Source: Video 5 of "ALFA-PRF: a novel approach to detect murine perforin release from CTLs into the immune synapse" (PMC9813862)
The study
The authors put a short ALFA-tag on mouse perforin, the pore-forming protein that cytotoxic T cells use to kill targets, and test whether fluorescent anti-ALFA nanobodies in the medium can be used to follow its release from live cells.

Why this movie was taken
It is the calcium-chelator condition. Primary CD8 T cells from Prf1-/- OT1 mice (no perforin of their own) express tagged wild-type perforin and Lifeact-mScarlet. They are added to glass coated with anti-CD3/CD28 antibodies, an artificial activating surface, in 2.5 mM EGTA. Red is Lifeact-mScarlet (actin); green is anti-ALFA Atto 488 nanobody, which binds the tag. Live TIRF imaging, so only signal close to the glass is seen. Single panel; one frame every 5 min for 45 min, clock printed; time 0 is about 3 min after the cells are added. The focus is reset by hand before each image. Scale bar 10 µm. The file is matched to the movie by its number.

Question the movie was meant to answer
With EGTA present, what do the actin and nanobody signals at the glass do over 45 min?

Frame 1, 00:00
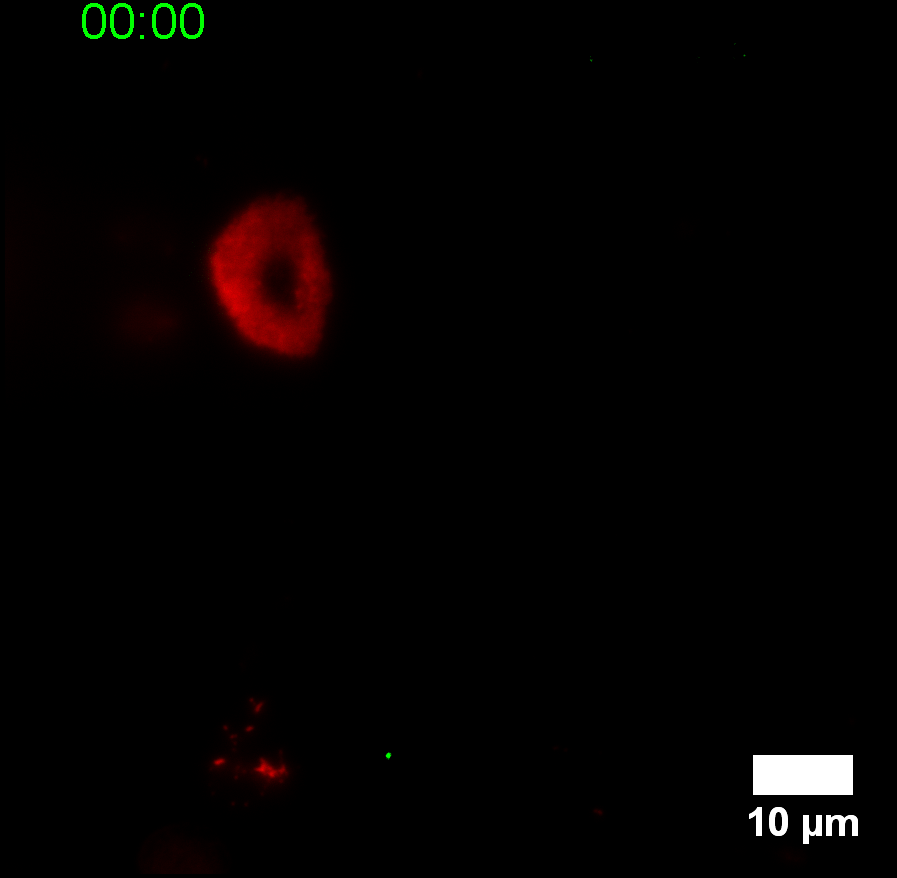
A cytotoxic T cell kills by pressing onto its target, clearing actin from the centre of the contact and fusing perforin granules with the membrane there. Here anti-CD3/CD28 on the glass stands in for the target, engaging the T cell receptor and CD28. Receptor signalling normally drives actin-based spreading and opens calcium entry, and granule fusion depends strongly on that calcium. EGTA removes the external supply, so the test is whether spreading can proceed while release fails. Perforin exposed at the contact should capture nanobody from the medium, although perforin also needs calcium to bind membrane, so a missing signal could partly reflect poor retention.

About 3 min after addition, one cell has already spread to roughly 12 by 16 µm, with Lifeact-marked actin in a broad ring around an actin-poor centre about 4 µm wide. Early actin remodelling has therefore happened despite the chelator. A second site shows only scattered actin patches, probably a cell touching by its protrusion tips, or fragments left by one. Faint hazes nearby are probably cells not yet firmly down. No nanobody signal appears under the spread cell, even in its cleared centre; the few puncta lie on bare glass and are probably stuck nanobody, so they cannot be read as release.

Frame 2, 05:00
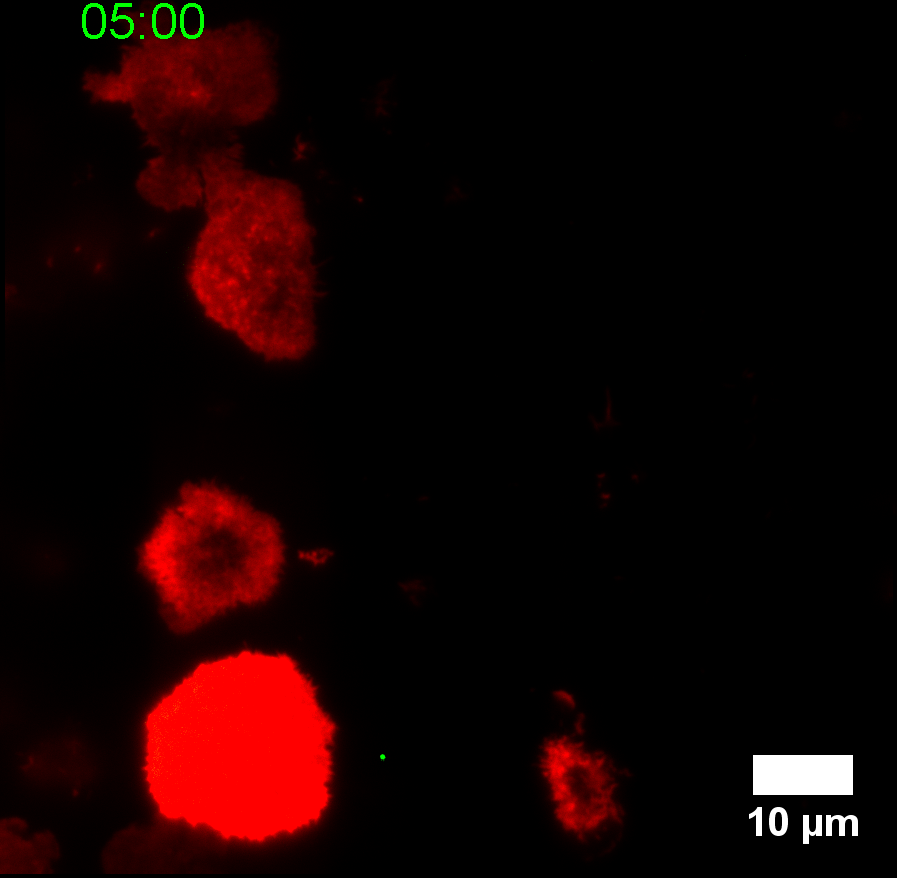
More T cells have engaged the antibody coat and spread without external calcium. Over 5 min, the site of scattered actin patches has become a bright contact about 20 µm across. This favours those patches having been the first protrusion tips of a landing cell, not fragments left behind. Its Lifeact signal is saturated, so any internal ring is hidden. A neighbour about 14 µm wide has ruffled edges and a dimmer actin centre, which probably reflects branched actin growth at the rim and loss inside.

The first cell has instead lost its cleared centre, and mottled actin now crosses the contact. In Jurkat cells, removing external calcium evened out synaptic actin and let it extend into the cleared zone in 15 of 45 cells (PMC4956410), so chelation may contribute. It need not be the cause: in the paper's empty-vector movie, whose legend mentions no EGTA, a ring present at 00:00 also fills by 05:00. Refocusing could also alter the contrast.

No discrete nanobody puncta appear beneath any cell. Faint speckle in the brightest one is probably bleed-through, and the persistent punctum remains on bare glass. Spreading therefore proceeds without detectable perforin exposure.

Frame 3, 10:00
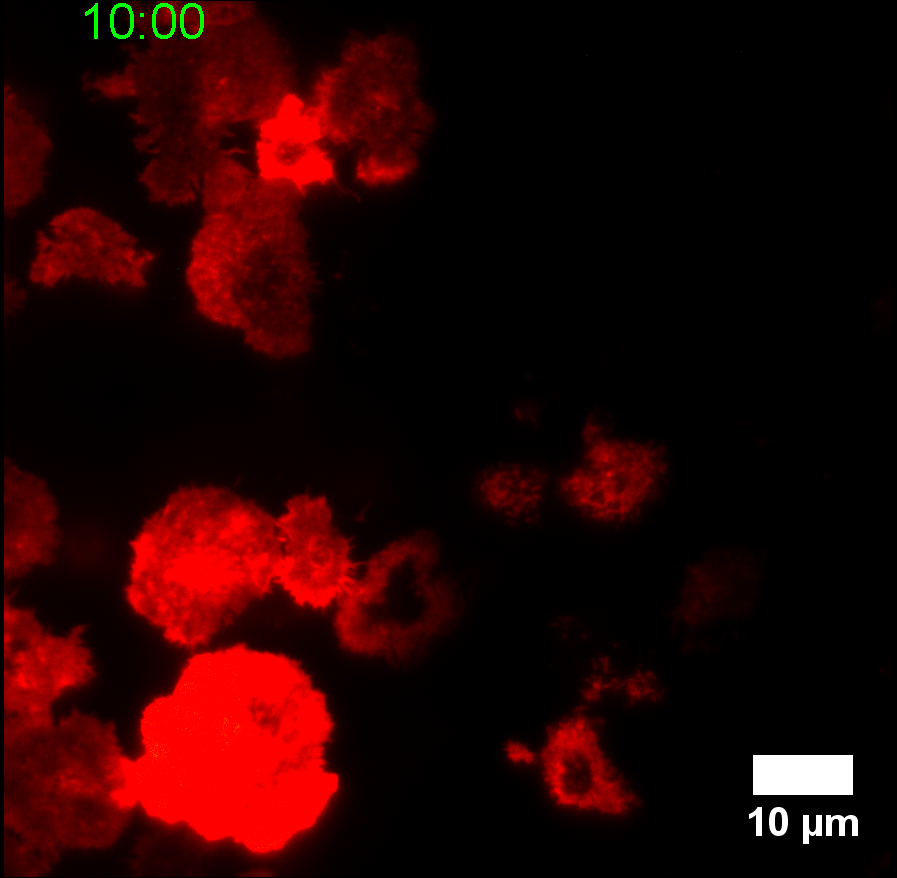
The T cells keep landing and remodelling actin without external calcium, so coat engagement still drives the cytoskeleton. Several new contacts have formed in 5 min. The small actin patch beside the ruffled cell has become a spiky contact about 7 by 11 µm, and scattered patches elsewhere have become one about 10 µm wide, again suggesting that protrusion tips touch first.

Actin clearing differs from cell to cell. The ruffled cell has filled its dim centre, and the first cell has not reopened: its actin is only slightly thinner in one mottled, off-centre area. A newly landed cell has a sharp gap about 4 µm wide, and a small neighbour keeps its ring. The very bright cell shows a first thinner patch about 3.5 µm wide, although saturation hides how much actin it has lost.

Even the cleared areas capture no visible nanobody, and the bare-glass punctum has gone, probably detached. In the paper's matched movie without EGTA, several cells already hold bright nanobody clusters by 10:00, so exposure would be expected by now. Actin clearing is therefore not enough for detectable perforin exposure. Failed calcium-dependent granule fusion is the likely reason, though poor perforin retention remains possible.

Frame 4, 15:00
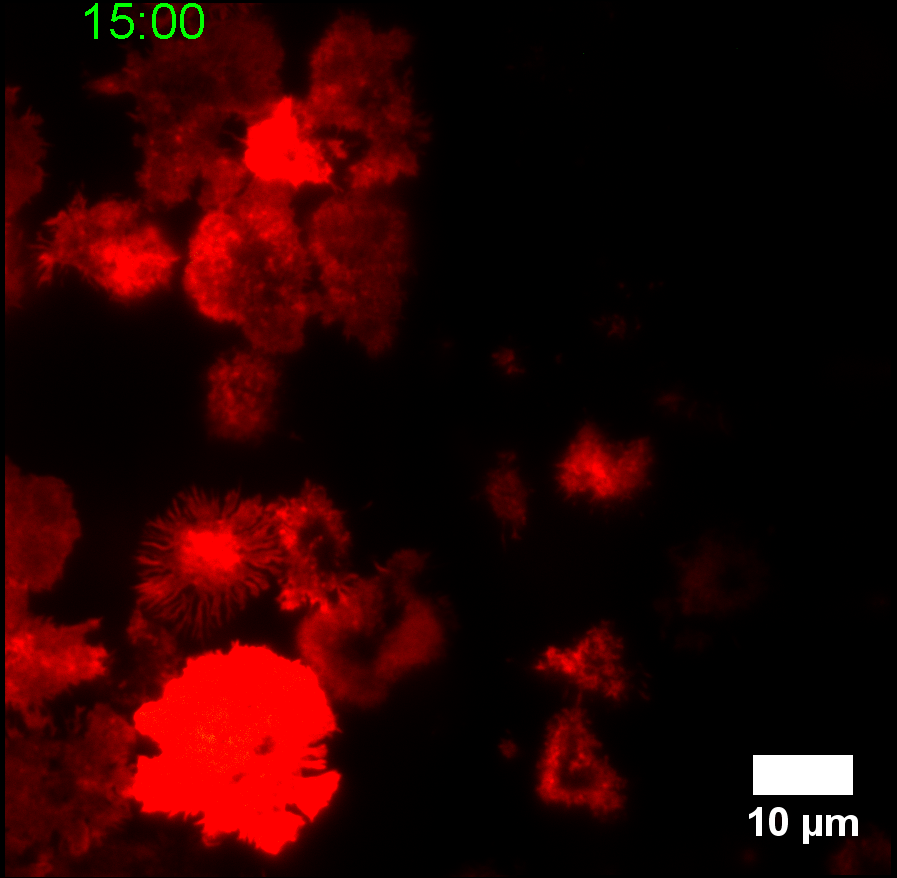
Some T cells have begun to pull in their contacts while others are still landing, so coat engagement without external calcium now yields a mix of spreading and retraction. The ruffled cell has replaced its continuous actin sheet with radial strands around a dense core about 6 µm wide. Because the strand tips remain near the old boundary, they are probably retraction fibres left as the edge drew inward, perhaps under myosin tension, although actin bundles within a thinning edge could look similar. The very bright neighbour shows similar slits along one side, suggesting partial edge withdrawal.

Meanwhile, a contact about 7 by 9 µm has appeared on bare coat and another beside the first cell. The first cell itself stays mottled without a clear opening. The spiky cell, however, has newly opened an actin-poor centre, and the small ring cell keeps the one it already had at 05:00, though some actin patches now lie in it. Clearing can therefore still form, and last for about 10 min, under chelation.

None of these openings shows convincing nanobody capture. The sparse speckle lies over actin-rich areas, probably as bleed-through, so perforin exposure remains undetected.

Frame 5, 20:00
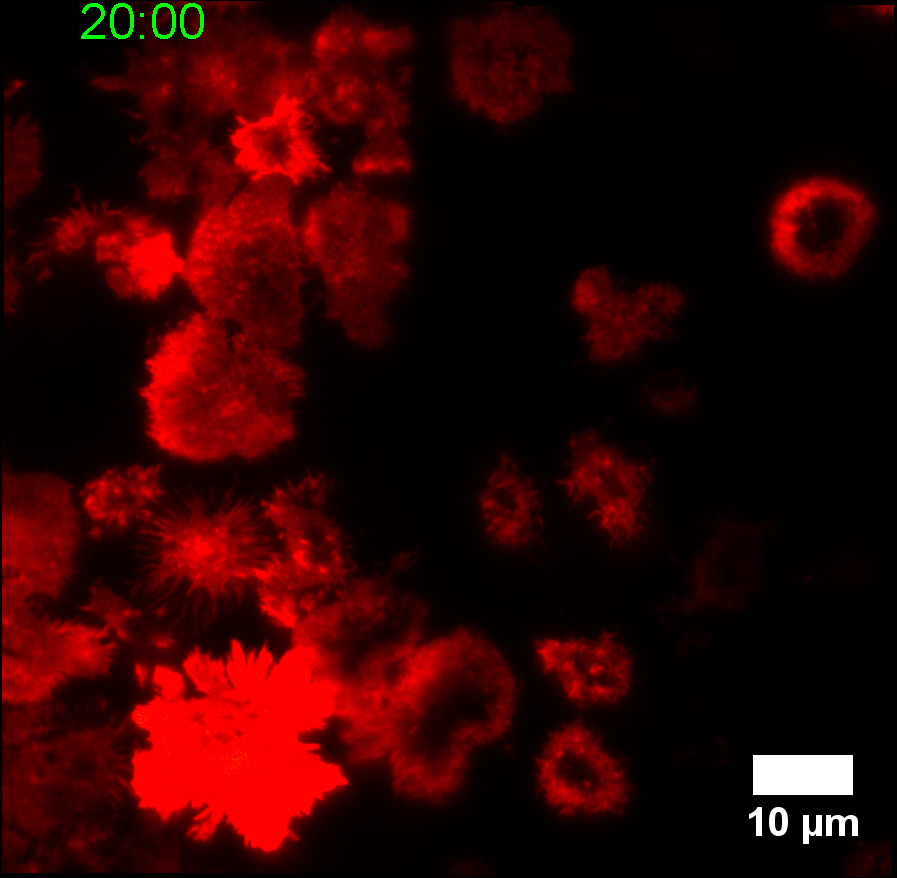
The T cells continue to spread, clear and retract without external calcium, each on its own schedule because they land at different times. The contact that was 7 by 9 µm has grown to about 16 by 14 µm in 5 min, with actin strongest along one edge, so receptor-driven actin growth is still vigorous. A newly landed cell already has a crisp actin ring, about 10 µm across, around an open centre, and several smaller contacts have sharpened into rings.

Older contacts are loosening. The radial-strand cell now has finer, fainter strands and a dimmer core, which fits retraction fibres being drawn out, although refocusing could add to the dimming. In the very bright neighbour, slits now cut into much of the margin and an actin-rich piece is nearly isolated outside it, strengthening the case for edge withdrawal, probably against persistent adhesions.

Cleared centres still show no discrete nanobody puncta, so even well-organised contacts expose no detectable perforin at 20 min.

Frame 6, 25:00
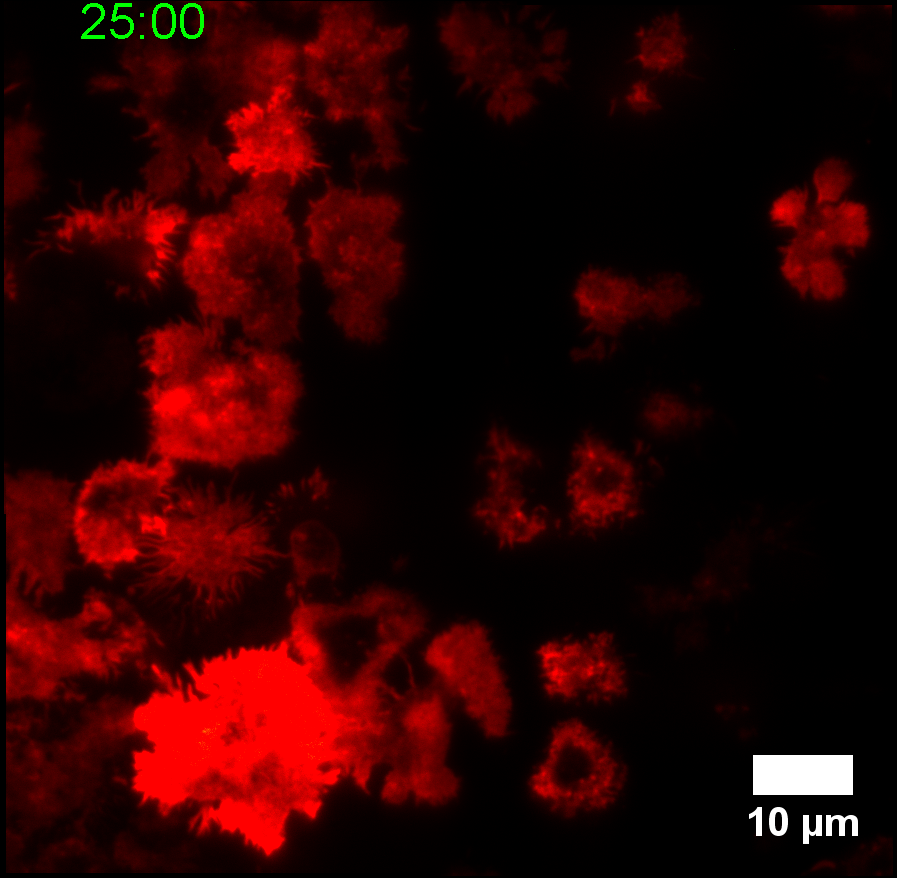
The T cells now remodel or lose contacts as readily as they form them, so without external calcium early organisation does not guarantee a stable synapse. The cell with the crisp actin ring has broken into about five smooth, rounded lobes within 5 min. This probably reflects uneven adhesion or blebbing as its ring is disrupted. The crescent-shaped contact beside the very bright cell has likewise split into separate patches. Next to the radial-strand cell, a mottled contact has mostly withdrawn, leaving faint streaks and a dim rounded outline.

Spreading continues elsewhere: a small patchy contact has become a ring about 9 µm across. The very bright cell has filled several marginal slits and no longer shows its nearly isolated piece, so its edge withdrawal was partial and reversible, not steady retraction as I had implied.

A small ring cell keeps its actin-poor centre, yet captures no visible nanobody. The sparse speckle in the saturated cell is still probably bleed-through, so perforin exposure remains undetected.

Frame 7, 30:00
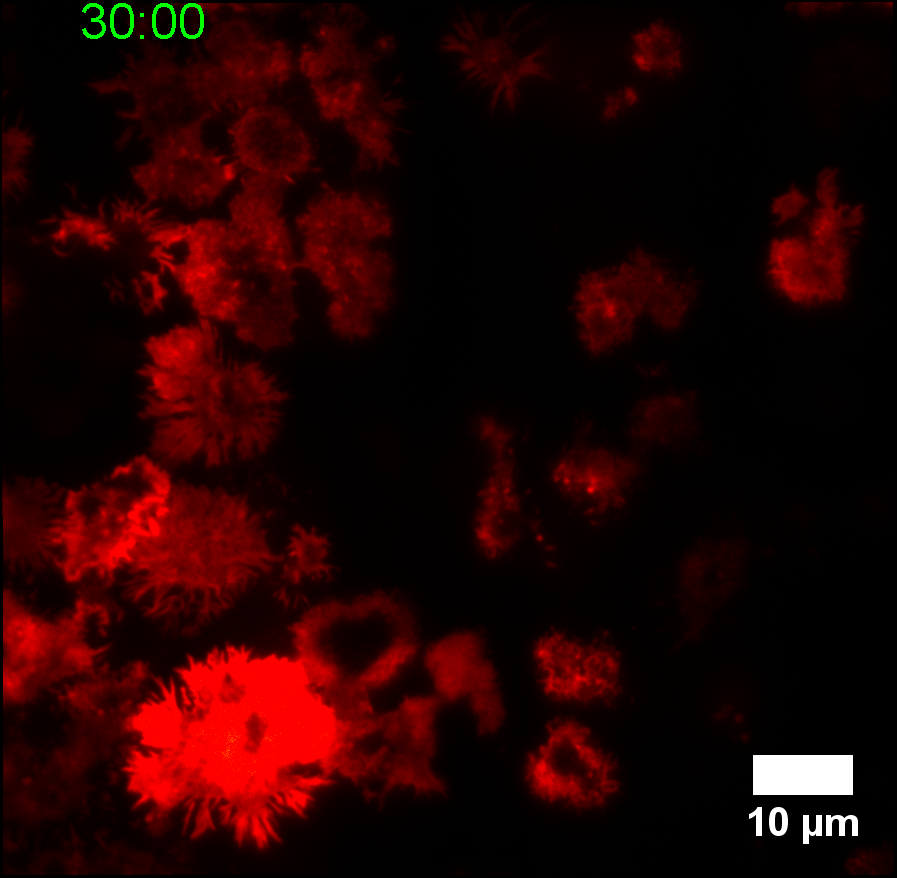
The T cells keep switching between sheet-like spreading and edge withdrawal without external calcium. A broad mottled contact about 15 µm wide has been cut by radial slits within 5 min and has lost its brightest actin patches, probably as its edge retracts between persistent adhesions. The saturated cell's margin is also more deeply fringed, and a contact near the top has thinned to radial streaks. A bright, spiky contact has become a dim, smooth-edged ring about 8 µm across, suggesting loss of dense actin, though refocusing may add to the dimming.

The radial-strand cell has refilled much of its fringe with a continuous sheet, so its withdrawal was reversible, not the progressive loosening I inferred at 20 min. The lobed cell has likewise regained a rounded main contact, while its outer lobes have shrunk.

The saturated cell has opened a small central gap, and a neighbouring contact now surrounds a wide one. Neither captures visible nanobody, so clearing still occurs without detectable perforin exposure.

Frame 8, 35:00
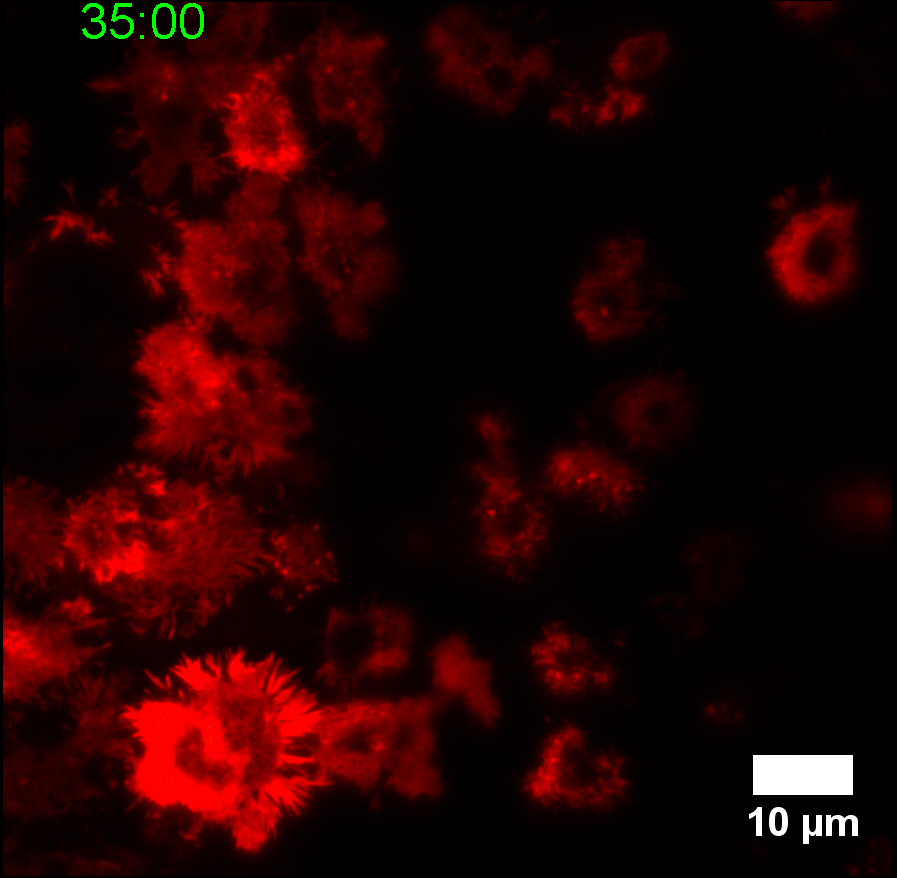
The T cells can still undergo large-scale actin clearing 35 min into chelation, so lasting loss of external calcium has not blocked this step. The saturated cell has widened its small central gap into an irregular actin-poor zone about 5 by 8 µm and opened a second one about 4 µm wide, separated by a dense strip, while long radial spikes fringe much of its margin. Disassembly or outward flow of central actin could do this, with the spikes probably marking edge withdrawal between adhesions; two overlapping cells remain possible.

The lobed cell has rebuilt a smooth ring, about 9 by 10 µm around an open centre, so its earlier break-up was reversible. The dim smooth-edged ring is bright and textured again, so its actin loss was transient or partly focal. The streaked contact near the top has refilled as a patchy sheet, whereas the wide ring beside the saturated cell has shrunk and faded.

None of the cleared centres captures visible nanobody. The saturated cell's speckle fades where Lifeact falls and has kept no fixed pattern from frame to frame, unlike the stable clusters in the paper's movie without EGTA. Bleed-through or noise therefore explains it better than captured perforin, and exposure remains undetected.

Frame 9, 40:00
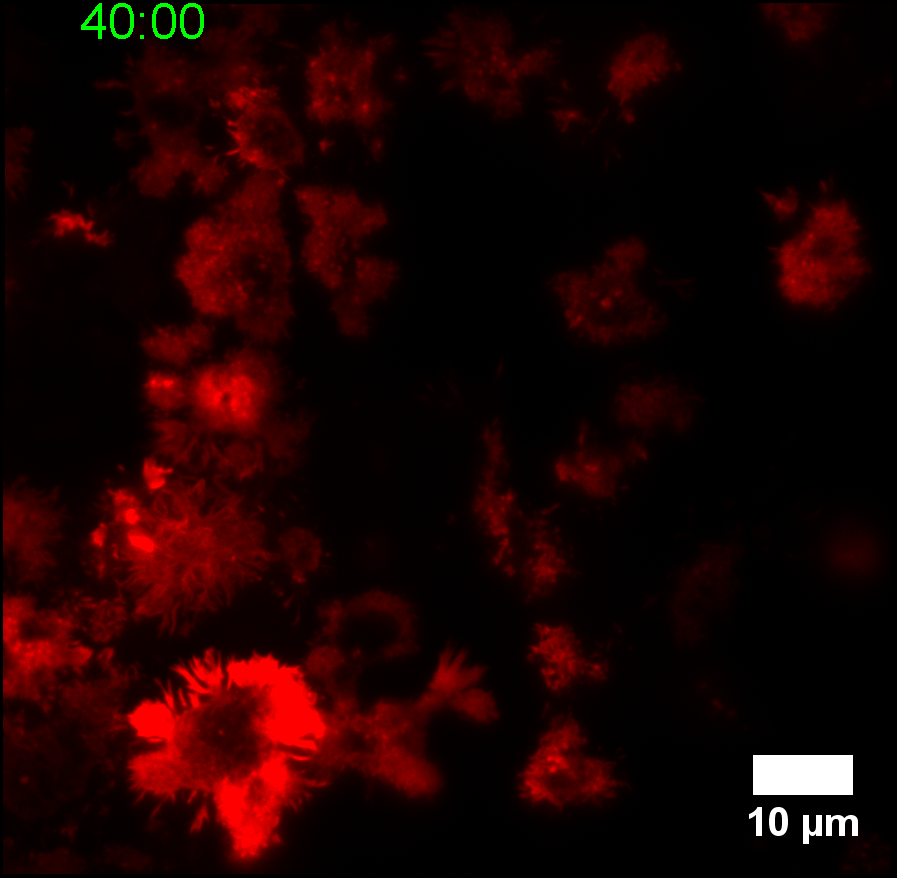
The T cells are still remodelling actin vigorously at 40 min without external calcium, though many contacts now look smaller or dimmer. The dimming is shared by the paper's matched movie without EGTA, so much of it is probably bleaching or focus, not an effect of chelation. The saturated cell has lost the dense strip between its two cleared zones, leaving one actin-poor centre about 8 µm wide. This makes two overlapping cells less likely. Its edge has also switched sides: actin has filled most of the slits on the formerly fringed flank, while the once-solid opposite flank has thinned and split into blocks and spikes. Local actin growth and withdrawal probably alternate around the rim.

The broad contact that earlier showed radial slits has gathered its brightest actin into a dense core about 8 µm wide, but a dimmer fringed sheet still surrounds it, so actin has concentrated more than the contact has collapsed. The contact beside the radial-strand cell has broken into compact actin clumps, suggesting edge withdrawal that leaves adherent remnants. The rebuilt smooth ring has largely refilled its centre, so clearing remains reversible.

Even the widest opening yet captures no visible nanobody, so actin is unlikely to be the barrier to perforin exposure.

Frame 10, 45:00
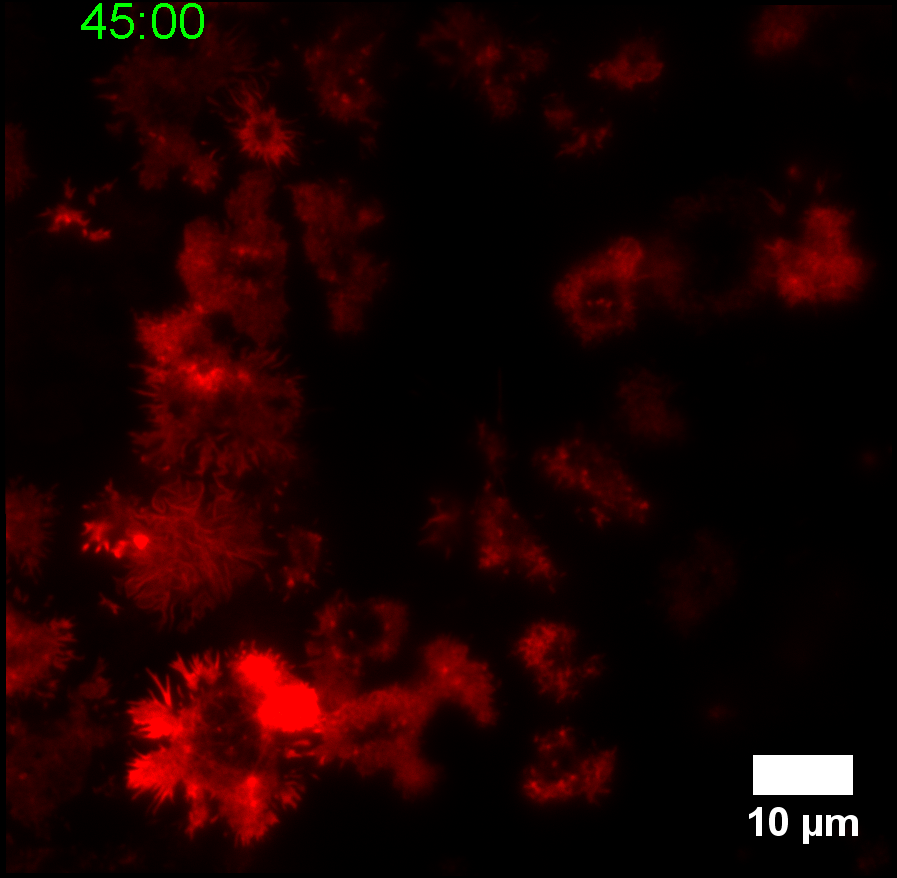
The T cells end the 45 min still able to clear, regrow and retract their contacts without external calcium. Above the radial-strand cell, the dense actin core has dispersed, leaving bright remnants within a fringed sheet about 16 µm wide. Because a dimmer sheet already surrounded the core, actin has probably been redistributed inside the contact more than the cell has spread anew. A cell on the sparser side has opened an actin-poor centre within a brighter ring, and a faint ring about 12 µm wide beside it suggests a late landing. The saturated cell keeps its cleared centre, but its once-continuous flank has shrunk to two dense blocks and a spiky fringe.

The radial-strand cell's strands now curve and loop across its interior, so many are probably actin bundles or membrane folds, not the retraction fibres I first proposed.

No cleared centre shows visible nanobody, whereas cells in the paper's matched movie without EGTA still hold bright clusters at this time. Chelation therefore leaves actin remodelling active while perforin exposure stays undetected, consistent with blocked calcium-dependent granule fusion. This movie alone cannot exclude released perforin failing to stay on the membrane.

